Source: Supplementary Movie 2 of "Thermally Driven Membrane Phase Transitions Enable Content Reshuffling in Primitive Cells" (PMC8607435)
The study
The authors use cell-free model protocells, vesicles made of single-chain fatty acids, and test how their membranes and contents respond to changes in temperature and to the accompanying changes in buffer pH. No living cells are involved.

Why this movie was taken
It shows vesicles of myristoleic acid at the lower lipid concentration (10 mM); a companion movie shows 50 mM. The sample is filmed by hot-stage epifluorescence microscopy, single panel, greyscale, while it is heated and then cooled. The inset at lower left is a thermometer scale from 25 °C to 95 °C whose marker gives the temperature. The ramps in the study are 0.1 °C per second; the rate and any hold for this movie are not separately stated. No clock is printed and the frame interval is not given. The fluorescent label is not named in the main text; the signal is probably a lipid dye, but this is unsure. Scale bar 10 µm.

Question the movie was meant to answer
Do the fluorescent lipid structures change in shape, size, number or movement as the temperature is raised and lowered, and if so at what temperatures?

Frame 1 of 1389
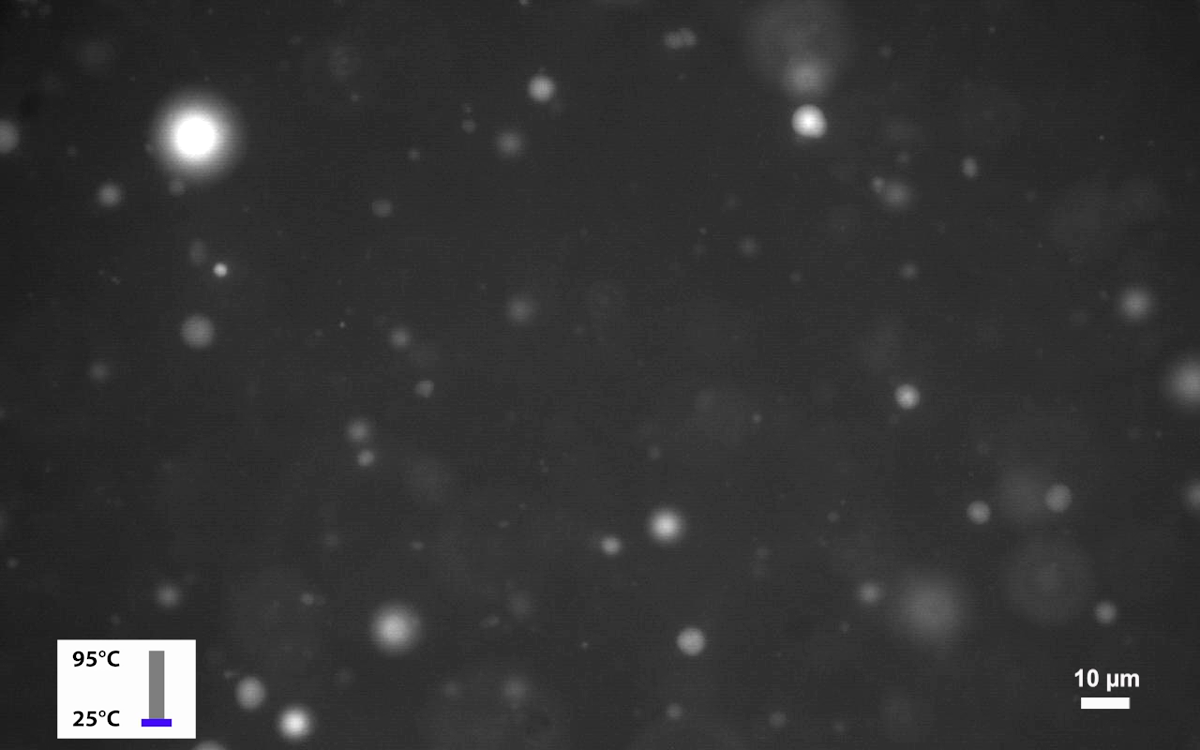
Myristoleic acid, a single-chain fatty acid with 14 carbons and one cis double bond, assembles here into protocell-like particles without proteins or metabolism. From other work, such bilayers form near the acid's apparent pKa, where protonated and ionised headgroups share hydrogen bonds. More ionisation favours micelles, and more protonation favours oil droplets. The molecules also flip between leaflets and exchange with dissolved monomer, so the membranes can reorganise quickly. The cis bond keeps the chains fluid well below room temperature, so heating should not cross a chain-melting transition. Instead, the experiment tests whether heat, and the shift in buffer pH that comes with it, changes which assembly is stable, and whether cooling reverses this. At 10 mM, less lipid is available above the dissolved monomer pool than at 50 mM.

The marker sits at 25 °C, and the lipid is already assembled into separate, mostly round particles, from specks to bodies several micrometres across, with a few touching pairs. Most look like filled discs rather than rimmed shells, which fits multilamellar vesicles, droplets or labelled contents; widefield blur prevents a choice. One body is far brighter than the rest, probably a dense lipid aggregate or droplet. Faint, broad discs are probably large vesicles or out-of-focus particles. One frame cannot show movement.

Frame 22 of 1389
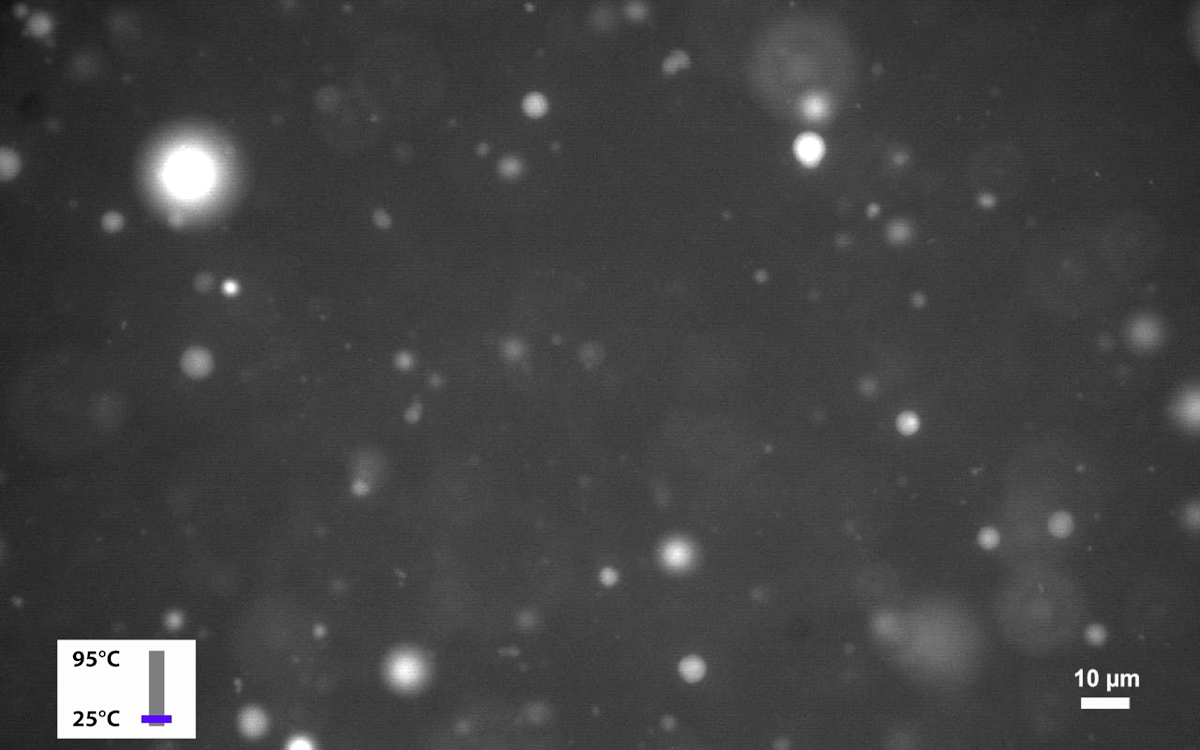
Myristoleic acid assemblies persist through the first few degrees of heating: the marker has risen to roughly 28 °C, and the same particles can be followed throughout without clear budding, fusion or dissolution. This small warming has evidently not shifted the balance among bilayers, droplets and micelles enough to remodel them visibly.

Most particles travel the same way by about 4–8 µm, so flow or stage drift probably carries them. Unequal steps and a touching pair that turns while staying together suggest that Brownian motion and depth-dependent flow add to it. Two neighbouring particles left of centre come to overlap as one blurs, but both remain distinguishable, so this is not fusion.

The particles and the background brighten together, and the halo around the brightest body widens. Simple thermal quenching would dim the dye, so this probably reflects detection or focus, though a change in dye environment is possible; it does not show lipid growth.

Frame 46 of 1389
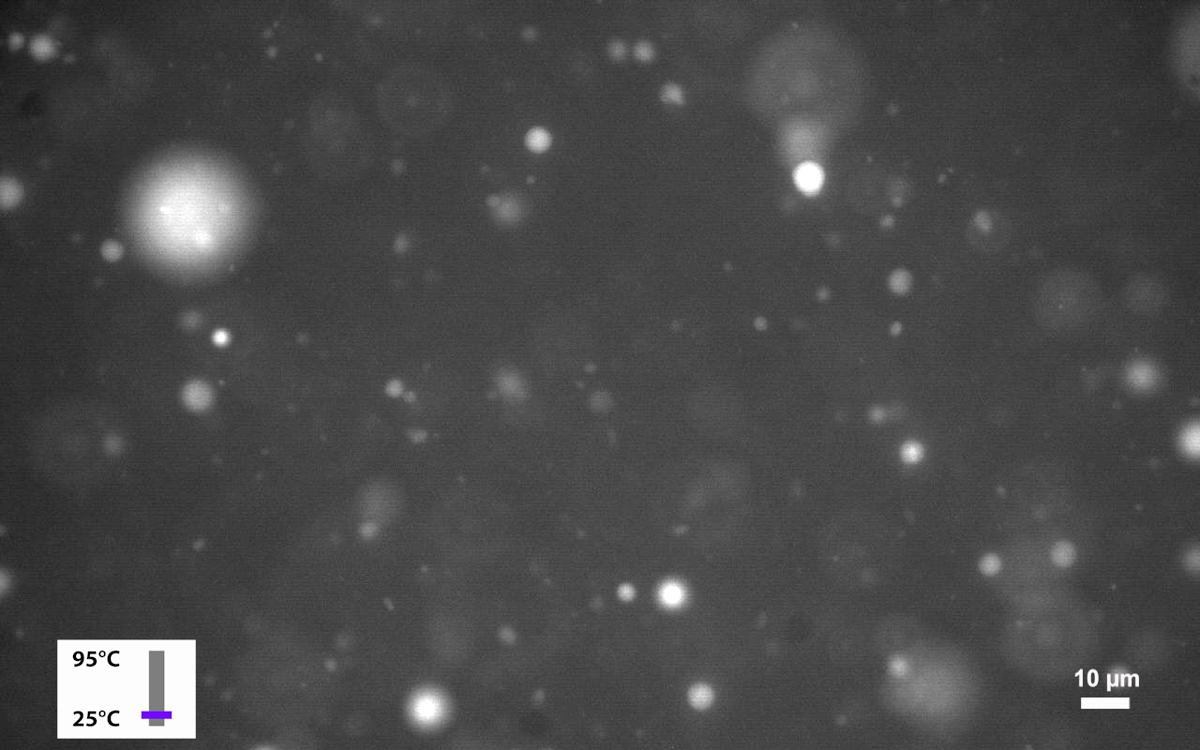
Myristoleic acid assemblies still show no clear thermal remodelling as the marker reaches roughly 33 °C. The trackable particles keep their identity, without convincing fusion, division or dissolution, so their lipid packing probably remains stable over this small rise.

Motion is what changes. Most particles drift the same way by about 6–10 µm, while the large faint vesicle beside the bright pair moves only about 4 µm, which suggests flow varying with depth rather than stage drift alone. Elongated particles and small doublets also reorient as they travel, consistent with Brownian tumbling or shear. Some particles are carried out of the field, so their loss is not dissolution.

The brightest body spreads gradually into a broader disc with a dimmer core. Sharper specks now overlie it while other particles come into focus, so it has probably shifted in depth rather than swollen or released lipid. This favours focus as the cause of its earlier halo growth. The specks probably lie in front of it, although contact cannot be excluded.

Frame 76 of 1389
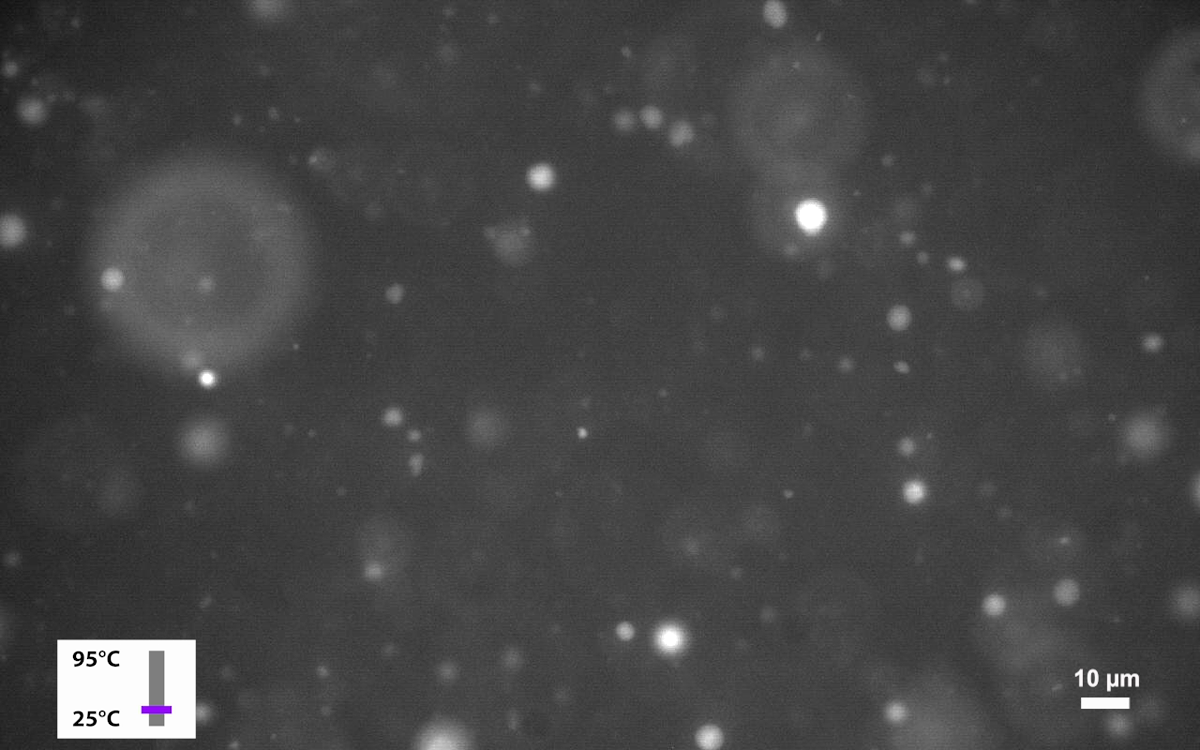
Myristoleic acid assemblies still keep their identities as the marker climbs to about 38 °C, so the extra heat and accompanying pH change have not visibly pushed the lipid into a different phase.

The brightest body spreads steadily from about 27 to 45 µm across while dimming strongly and developing a pale rim. Taken literally, that would mean more than a fourfold volume gain, but fading with a ring-like outline fits a lipid body moving further from focus. Its neighbours' focus also changes: the faint companion beside the bright particle broadens, while a speck below the disc sharpens. The rim is therefore not evidence of an opening vesicle.

The common drift continues at roughly 6–10 µm, but one small pair travels about 14 µm and catches up with a neighbour that moves only 8 µm. The three end in a row, still distinct, without visible fusion. Depth-dependent flow probably explains this. The large faint vesicle now nearly keeps pace with its neighbours, so its earlier lag was weaker evidence for such layering.

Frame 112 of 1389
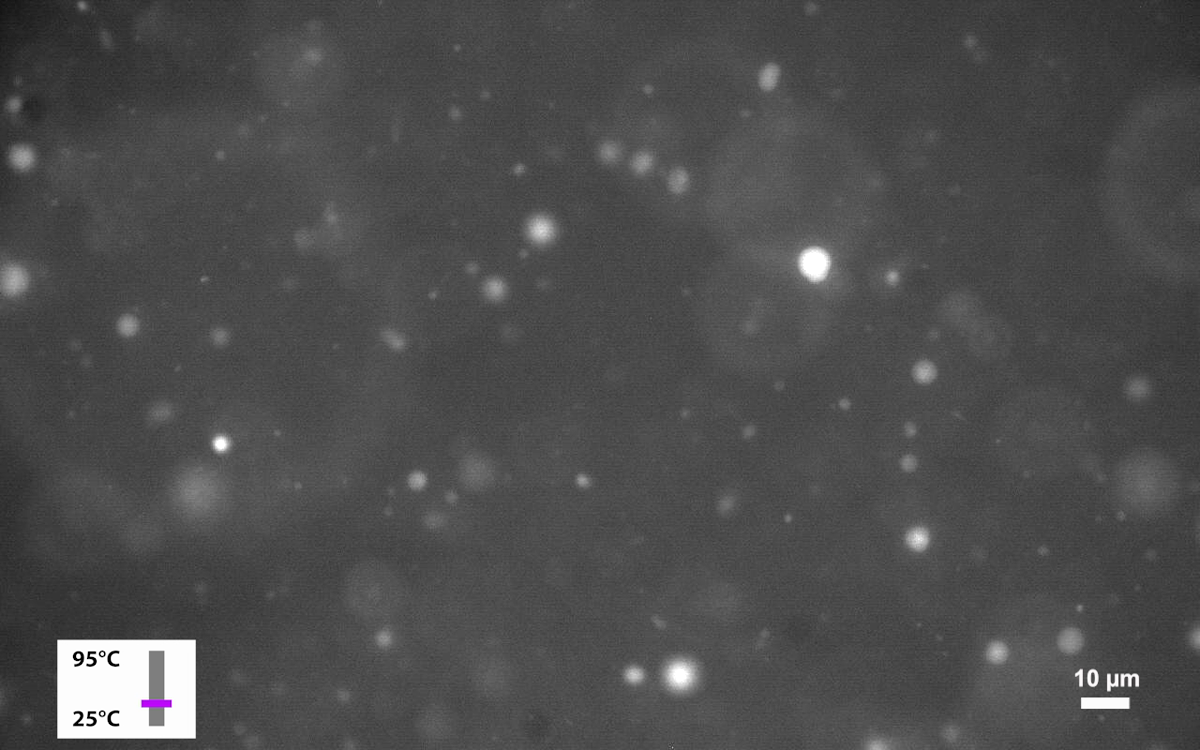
Myristoleic acid assemblies remain intact as the marker reaches roughly 44–45 °C, and close encounters between them still do not lead to fusion. A small particle beside a larger bright one, low in the field, comes nearly into contact with it, then separates to about its original distance. The row of three near the top also loosens slightly. These neighbours are therefore not firmly stuck together, perhaps because ionised headgroups repel each other.

The formerly brightest body spreads steadily from about 45 to 85 µm and almost disappears into the background. Real swelling would have required roughly a sevenfold volume gain, yet particles overlying it keep drifting undisturbed, so this supports defocus rather than growth or dissolution. The two faint discs beside the bright particle broaden too, while many small particles stay sharp and one blurred particle sharpens. Refocusing of a layered sample could explain this, as could faster rise of large, buoyant lipid droplets; depth is not measured. Common drift continues at roughly 7–14 µm.

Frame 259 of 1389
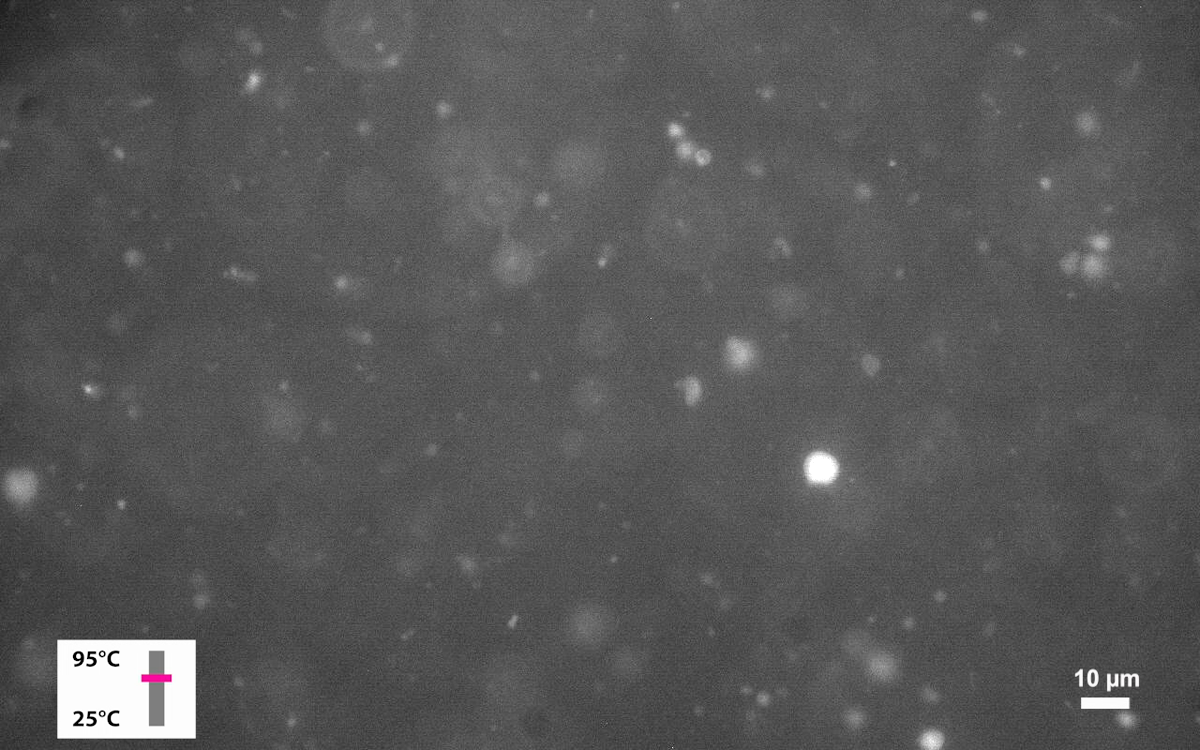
Myristoleic acid assemblies survive heating to roughly 70 °C, but a growing minority become elongated. Among the resolved bodies, the share at least 1.6 times longer than wide stays near 10% up to about 60 °C, then rises to about 18% from roughly 62 °C. A group near the right edge contains capsule-like bodies about 4 µm long that turn as they drift, and thin short rods appear elsewhere. Fluid bilayers with excess area could deform this way, as heat and shifting pH change headgroup ionisation and lipid exchange.

Individual particles are less decisive. One of the row of three becomes notched from about 55–60 °C and stays so. The oval particle above it looks two-lobed near 58–62 °C, round again near 67–69 °C and lumpy at the end, so it may be a tumbling doublet; it was already uneven near 45 °C.

The brightest remaining particle stays round at about 7 µm, as expected for a droplet or dense multilamellar body, though its saturated signal hides any internal change. It drifts about 44 µm. Other round neighbours blur progressively and the faint discs fade, so vertical motion or refocusing explains these losses better than dissolution. Small clusters now in view partly entered with the drift, so they do not demonstrate heat-induced aggregation.

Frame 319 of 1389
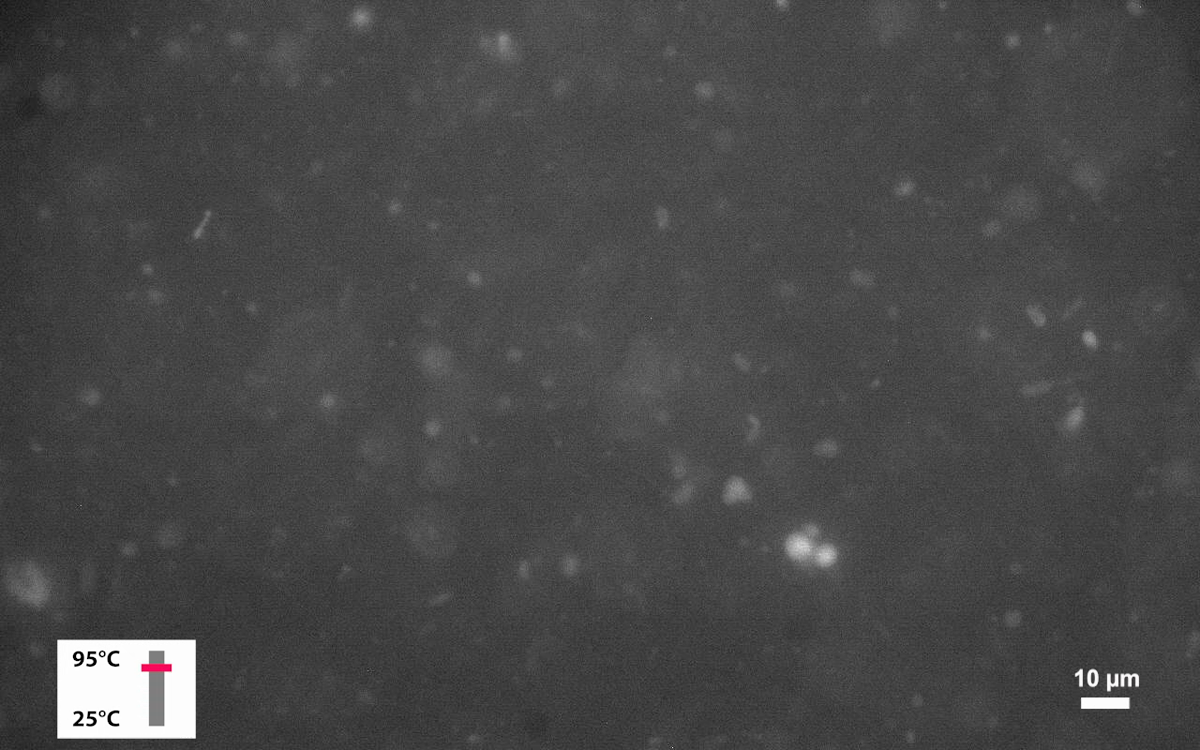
Myristoleic acid assemblies now elongate across the population, as the marker climbs from about 70 to 81 °C. The share of clearly elongated bodies rises from about 18% to nearly 37% around 77–80 °C. The lobed particle near the brightest body turns heart-shaped, and from about 76 °C a straight rod lies in its place, reaching about 14 µm near 78 °C. It shortens by 80 °C, and a compact lobed particle sits there at 81 °C. Rods in the cluster toward the right edge also shorten. Soft, fluid bilayers with excess area could elongate and relax like this, perhaps as shifting ionisation alters preferred curvature. A rod tilting end-on could look retracted, but the change is too widespread for tilt alone.

The brightest body gains a bump at about 74 °C, then becomes two- and three-lobed. At about 78 °C short tubes project from between its beads; they shorten, leaving two large beads and a smaller one, still clustered. This fits budding or division, but an existing cluster could have unstacked or tilted as its saturated glow dimmed, and full separation is not resolved. Motion blur is unlikely because the bright body is not streaked.

Particles and background dim overall, which could be thermal quenching or defocus and does not establish dissolution.

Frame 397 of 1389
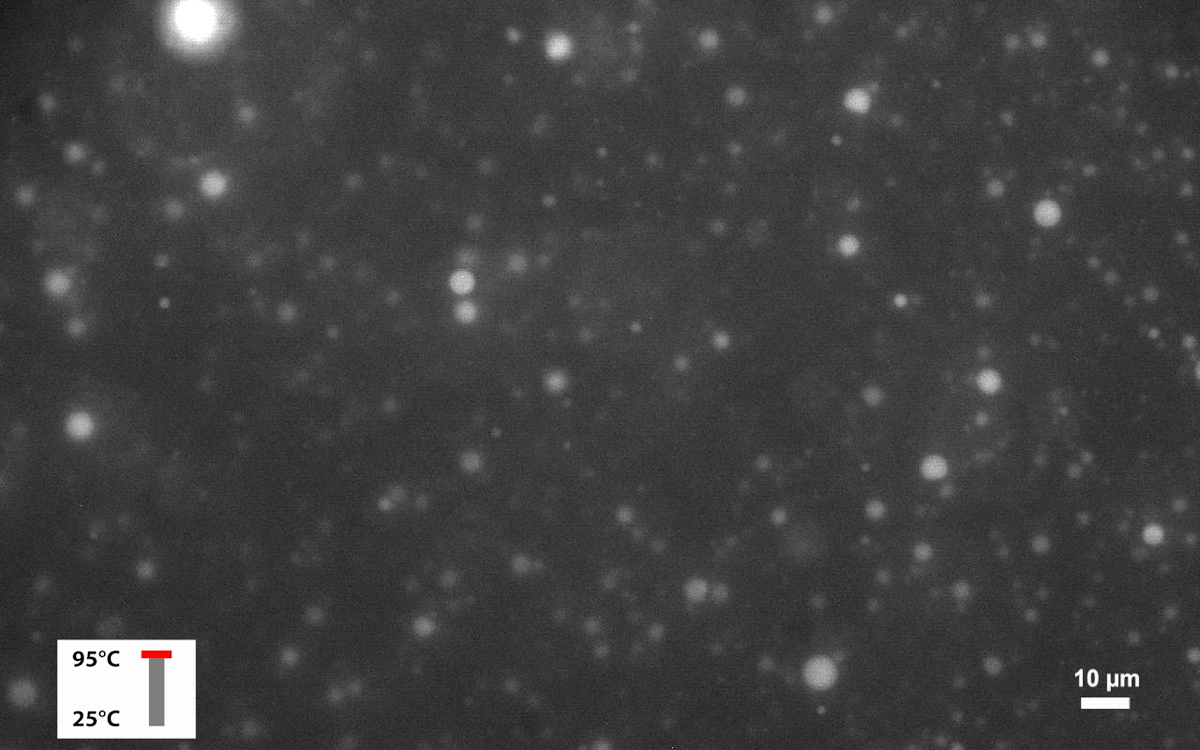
Myristoleic acid now shifts from irregular assemblies to compact spheres, most clearly between about 81 and 85 °C: the share of elongated bodies collapses from about 37% to 3%. The bright cluster first extends a tail of small beads, then a single smooth sphere of about 7–7.5 µm takes its place and stays round to 95 °C. The earlier budding therefore did not lead to lasting division: the lobes probably coalesced, though the merger itself falls between frames. The nearby lobed particle gives way to two round bodies that remain side by side without fusing.

Rounding and coalescence fit bilayers giving way to oil-rich droplets, where interfacial tension favours spheres. Protonation could drive this if buffer pH falls on heating, alongside direct thermal effects, but dense multilamellar vesicles could look similar.

From about 85 °C, broad faint discs contract one after another into sharp, bright spheres that then stay in focus. One narrows from about 22 to 5 µm while its total signal stays roughly constant, and two overlapping discs end as a separate pair, so this is better read as dense droplets arriving at the focal plane than as loose lipid collapsing. Oil is lighter than water, so they are probably rising toward the upper glass. The growing number of spheres at 95 °C therefore largely reflects arrival.

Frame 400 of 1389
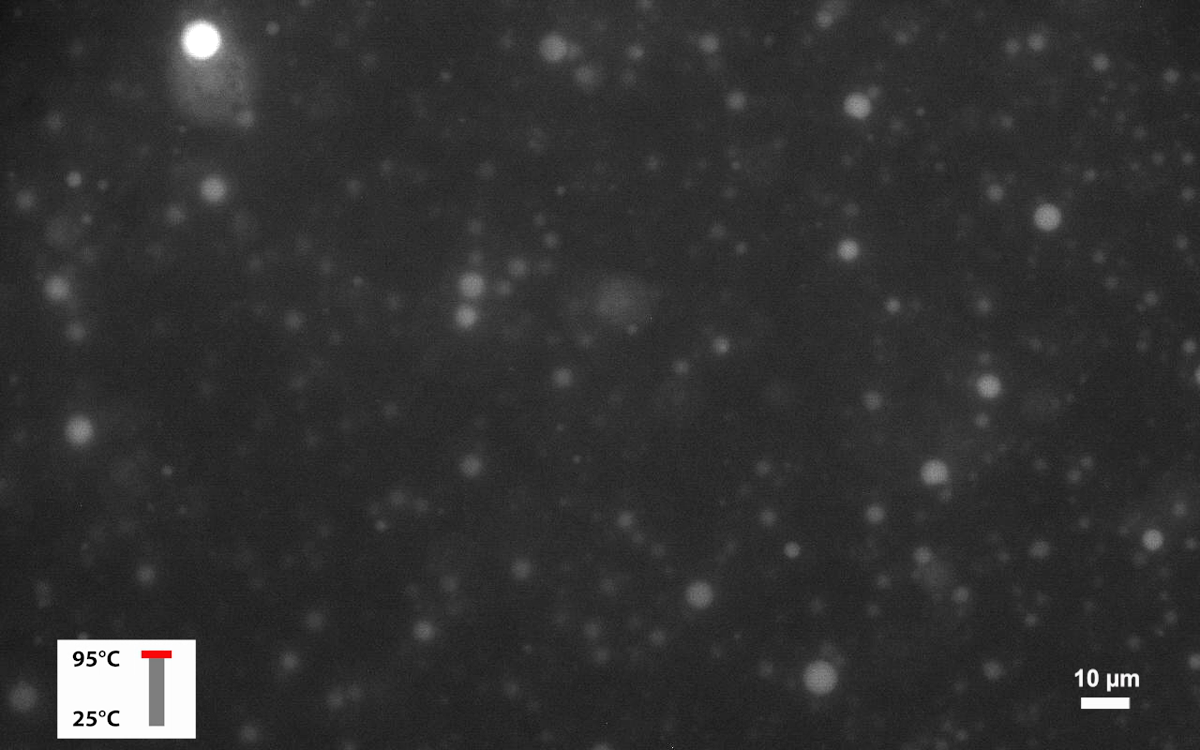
Myristoleic acid stays in compact, mostly round bodies at 95 °C, consistent with the oil-rich droplets proposed earlier, and coalescence has begun. Low in the field, a sphere of about 5 µm that had been touching a smaller neighbour gives way to a single, slightly larger sphere. It sits a little toward where the neighbour was and the neighbour is gone, as a merger would predict, although the join is not seen. The stacked pair left of centre shifts sideways without fusing, so contact alone is not enough.

The very bright body near the top sharpens from a haloed blob to a sphere of about 8 µm, completing the same contraction that other discs showed during the last degrees of heating. It has moved into focus rather than shrunk. A faint, uneven patch about 15–17 µm across now shows beside it, and a similar one appears near the centre; these are probably further droplets still approaching the focal plane.

The background and the spheres dim together by about a quarter in one step without changing size, so this is probably a change in illumination or exposure, not lipid loss.

